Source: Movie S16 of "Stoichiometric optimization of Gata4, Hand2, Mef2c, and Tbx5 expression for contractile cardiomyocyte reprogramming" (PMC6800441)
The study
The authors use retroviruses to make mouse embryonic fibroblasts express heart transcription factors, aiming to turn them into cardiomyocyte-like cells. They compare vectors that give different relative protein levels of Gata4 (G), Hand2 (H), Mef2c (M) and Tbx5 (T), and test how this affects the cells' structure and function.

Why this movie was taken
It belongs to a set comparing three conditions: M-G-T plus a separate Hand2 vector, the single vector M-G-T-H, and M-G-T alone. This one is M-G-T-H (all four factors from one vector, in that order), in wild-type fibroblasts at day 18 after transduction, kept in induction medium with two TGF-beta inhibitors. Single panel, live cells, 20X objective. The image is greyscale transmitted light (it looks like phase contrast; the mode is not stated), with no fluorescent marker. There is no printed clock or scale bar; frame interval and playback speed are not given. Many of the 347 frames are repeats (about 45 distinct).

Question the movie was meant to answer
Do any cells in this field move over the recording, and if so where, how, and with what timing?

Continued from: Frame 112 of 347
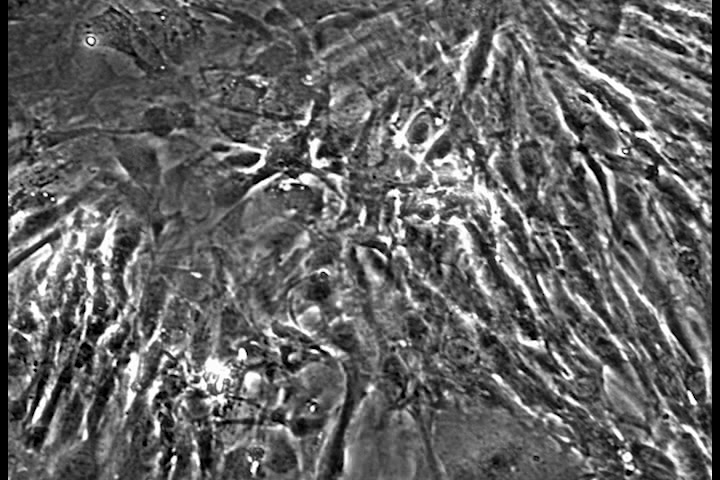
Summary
The four cardiac factors can push fibroblasts to build sarcomeres; in earlier work adding Hand2 to the other three gave more cells with organised sarcomeres (PMC6482135). A cell that succeeds should shorten when calcium rises, then recoil as calcium is cleared. Blocking TGF-beta lowers fibrotic gene expression and actin stress fibres, which otherwise oppose the cardiac programme (PMC4579788).

Here, cells in a confluent day-18 sheet shorten and return repeatedly. The dark piled-up cell draws its two ends together by about 2 to 4%, near frames 14, 29, 37, 46, 60, 71 and 90, more weakly near 97-101, and again at 112. Upper fan cells contract more slowly at frames 26-37 and 65-76, compressing the strip below them by up to 7%. Mid-tract cells, the lower fan, the border of the ridged broad cell, a cell beside the brightest cluster and the opposite tract also move reversibly. The broad thin cells and the teardrop-shaped cell stay nearly still, and no cell crawls or divides. Frames 116-230 repeat frames 1-115, and the remainder replays the same images apart from one darker extra image, so later cycles are not new beats.

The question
Yes, cells move. They shorten along their own axes and spring back, in the dark piled-up cell, along the fan, at the ridged cell's border, beside the brightest cluster and in the opposite tract. Timing differs between places: the dark cell twitches every 8 to 19 frames, irregularly; the lower fan cycles about every 25 frames; the ridged cell's border about every 30; the upper fan contracts twice, about 40 frames apart. These groups are out of step, so the sheet does not beat as one. Real rates cannot be given because the interval and playback speed are unstated, and with about one new image every three frames the briefest twitches may be missed or clipped. Fine line break-up every 15 frames comes from mixing two successive images; it marks moving cells but sets no rhythm. The brightness step and slight shift at frames 110-112 affect the whole field.

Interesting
First, a brief twitch in the dark cell is nested within the longer contraction of the upper fan. Calcium handling may be more mature in one than the other, or the fan's pull may be several cells acting in turn. Calcium imaging in single cells would test this.

Second, the opposite tract moves with the upper fan twice (near frames 26 and 67), then alone near 106. Chance overlap of similar rhythms is the simplest reading, with intermittent coupling possible. Recording many more cycles, with and without a gap-junction blocker, would decide; blebbistatin should abolish all active shortening.

Third, a broad cell near the fan carries short, parallel ridges, and the edges where it meets its neighbour draw together repeatedly. The ridges are probably actin bundles or folds; cardiac striations are not established at this magnification. Alpha-actinin and phalloidin staining, with sarcomere spacing measured, would show whether it contracts or is pulled. One field cannot rank the vectors; staining for the four factors in cells that beat and cells that stay still would test whether their ratio matters.

